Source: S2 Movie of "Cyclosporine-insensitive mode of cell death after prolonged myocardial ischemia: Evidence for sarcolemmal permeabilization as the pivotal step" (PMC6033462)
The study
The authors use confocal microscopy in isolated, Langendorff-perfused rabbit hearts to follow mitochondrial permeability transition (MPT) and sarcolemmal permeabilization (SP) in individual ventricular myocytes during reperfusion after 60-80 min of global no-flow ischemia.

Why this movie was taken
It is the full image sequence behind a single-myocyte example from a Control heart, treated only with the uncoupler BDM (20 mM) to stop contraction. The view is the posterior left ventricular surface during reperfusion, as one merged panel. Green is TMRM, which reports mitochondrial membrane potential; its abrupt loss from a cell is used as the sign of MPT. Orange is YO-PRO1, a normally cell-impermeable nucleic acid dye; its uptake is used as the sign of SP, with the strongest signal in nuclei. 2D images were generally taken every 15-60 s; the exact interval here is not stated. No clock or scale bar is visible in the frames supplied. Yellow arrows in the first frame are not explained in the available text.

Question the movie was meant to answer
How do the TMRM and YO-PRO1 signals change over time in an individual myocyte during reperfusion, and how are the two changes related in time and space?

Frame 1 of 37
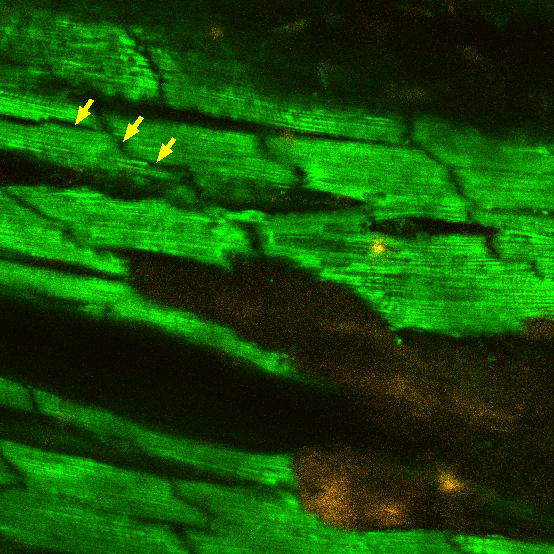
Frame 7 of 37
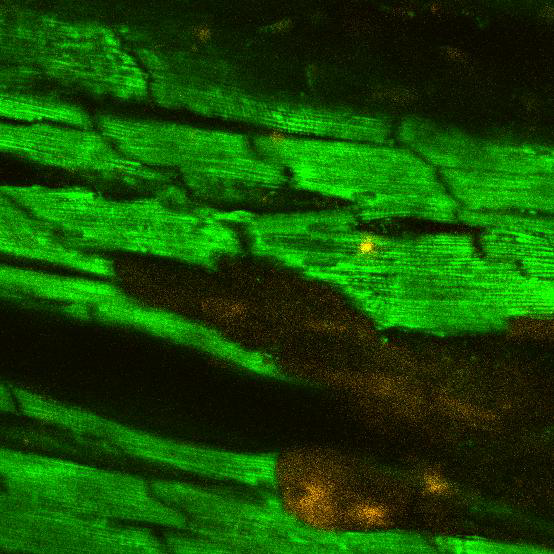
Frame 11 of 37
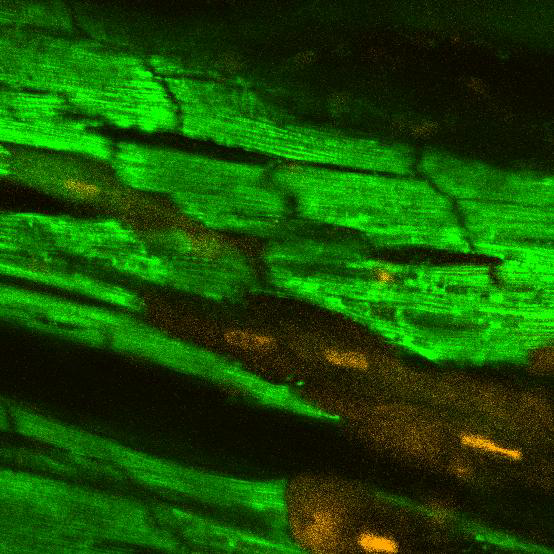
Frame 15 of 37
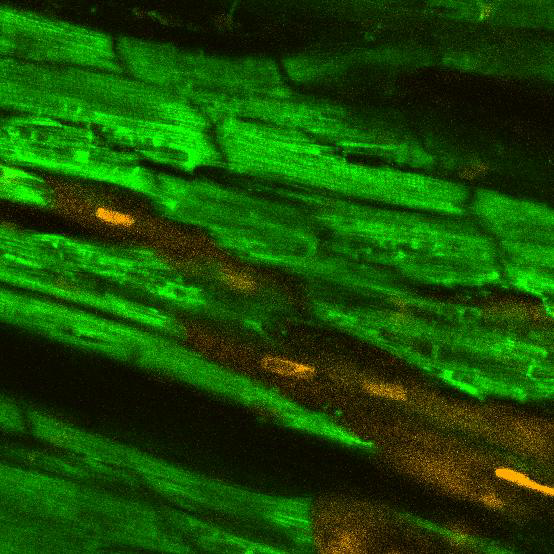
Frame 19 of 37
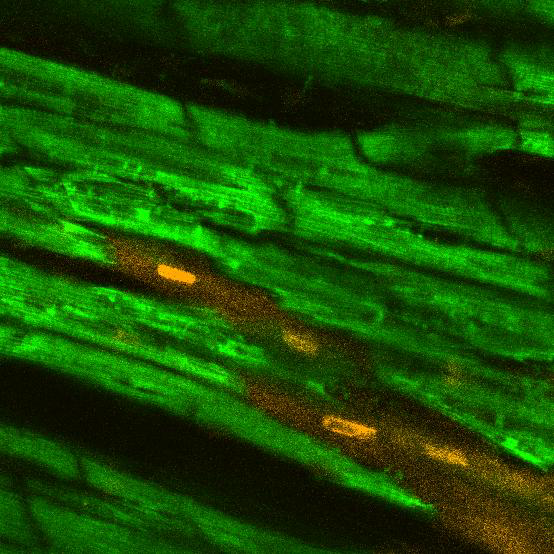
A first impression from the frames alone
YO-PRO1 is inside the myocyte about one image before its mitochondria finish losing TMRM. Seen: dye is barely detectable at frame 9 and lies along the cell at frame 10, including among rows still full of TMRM. Those rows become a smooth haze at frame 11 and are nearly gone at frame 12. The common scheme puts MPT first and membrane rupture later, and this order is the reverse. Inference: a sarcolemmal leak may come first and, through calcium entry, push mitochondria into MPT. Spatially, the dye is spread through the cell while TMRM loss still runs from the middle toward the outer end. Limits: the lead is one image, the tissue moved at this step, and calcium was not imaged.

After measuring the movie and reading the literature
Death dye enters before heart-cell mitochondria fully fail
In the one dying heart cell measured here, a dye that intact membranes exclude enters the middle of the cell less than one image before the mitochondria there lose their charge, which the authors already show, and one cell cannot tell which event causes the other.

When blood flow returns to a heart starved for over an hour, individual muscle cells die abruptly. Mitochondria lose TMRM, and the membrane admits YO-PRO1. The first reader saw the dye inside one dying cell before its mitochondria had emptied, and suggested that the leak drives mitochondrial failure.

The tests for that cause, a calcium signal, faster imaging and blocking calcium entry or the leak, cannot be run on these files. What can be tested is order, in one cell. With matched thresholds the dye leads in 4 of 6 regions, by 0.2 to 0.7 of an image, ties at the left end, and trails at the onset around the second nucleus. No lag exceeds one image.

The core sighting is real. With tissue motion removed, average orange rises from 18 to 27 between frames 9 and 10 while TMRM is at its peak (110 to 115), then TMRM falls to 60 and 32. Compared with live neighbours of equal green, 5 of 6 regions carry dye at frame 10, 11 to 20 units above controls that vary by 1.3, so bleed-through is excluded. The exception is the left end, so 'whole visible length' is wrong. At the neck and tail, TMRM is already falling. Rows at the nucleus are smoothing, so bright green there may include TMRM on its way out.

Other movies do not settle order. Under CsA one cell fills with dye several images before TMRM loss. In a second Control cell, TMRM falls first at one end and dye appears first at the other, though focus may have shifted. With H2O2, TMRM falls without orange in 3 of 4 tracked boxes; the fourth rises.

The paper already holds the finding. Fig 1 is this cell, and its legend states the same overlap. The text notes dye at the right and centre and probably not at the left. Its main proposal is the reader's inference, supported by CsA (8 of 9 cells SP first), FCCP and a digitonin example. It also reports that Control cells go either way, that its formal criteria put MPT first in this cell, and that a common cause is possible.

What is left is small: dye detection runs roughly right to left in this cell, a point the authors left open. One absolute threshold breaks the sequence, and the second Control cell lacks it.

Verdict: seen, partly misdescribed, cause untested, already published in the source paper.

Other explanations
1. Bleed-through or display mixing, about 3%. Against: neighbours of the same green show no excess; frame-10 excess is about 8-15 control SDs.
2. Overlap with another cell or a focus shift, about 10% for the whole effect, higher at the second nucleus and tail, where green persists (TMRM 30 at frame 16). Against: first nucleus and mid cell later go dark in TMRM.
3. Common upstream event causing both, about 30%. For: near-simultaneous onset, zero lag at the left end. The paper names it. Not testable here.
4. MPT first, dye following, about 20%. For: S5 left end (with a possible focus change near frame 16), second-nucleus onset, and TMRM dequenching on release (PMC4648198), which can keep a cell bright after pore opening. Against: FCCP and most S4 boxes show TMRM loss without dye.
5. Threshold dependence. The order reverses with the criterion: 20% of the frame 12-13 dye level gives dye first in most regions; 20% of the final level gives MPT first in Fig 1. This limits any claim from one cell.

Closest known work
Nearest, opened: PMC6033462 (the source). Same cell, same overlap, same proposed mechanism. Left as new: only my regional timing of the dye within this one cell, a hint.
PMC4648198, opened in passages: laser-induced pore opening in isolated cardiomyocytes, TMRM release with dequenching; bears on reading the haze, no leak-versus-MPT order in the passages read.
PMC8240287 (MG53 review), opened, no match for the terms searched.
Cited in the source, not opened: Matsumoto-Ido et al., Davidson et al., Wang et al., who concluded MPT precedes SP after shorter insults.
Other search hits seen as titles and openings only; none closer.

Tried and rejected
SIFT registration (unavailable; block matching used). Bleed-through (rejected). Dye along the whole cell (rejected at the left end). Universal dye-first order (contradicted at the S5 left end and the second-nucleus region). Repeated frames (only 1-5, 6 nearly so; outside the event).
S4 fixed boxes were replaced by tracked boxes. Over frames 1-8, A: TMRM 138 to 44, orange mean 18.8 to 17.0; B: 160 to 66, 23.3 to 22.8; D: 118 to 62, 19.6 to 21.3. Box C goes the other way: TMRM 122 to 32, orange 24.5 to 37.8 (median 22 to 28); a bright non-myocyte object may contribute but was not excluded. A also rises later (24.9 at frame 12, with a jump in green, so focus or tracking may have changed). The S4 contrast is therefore not clean.
S3 axial profiles after frame 22 are unreliable because the cell shortens beyond the fit.

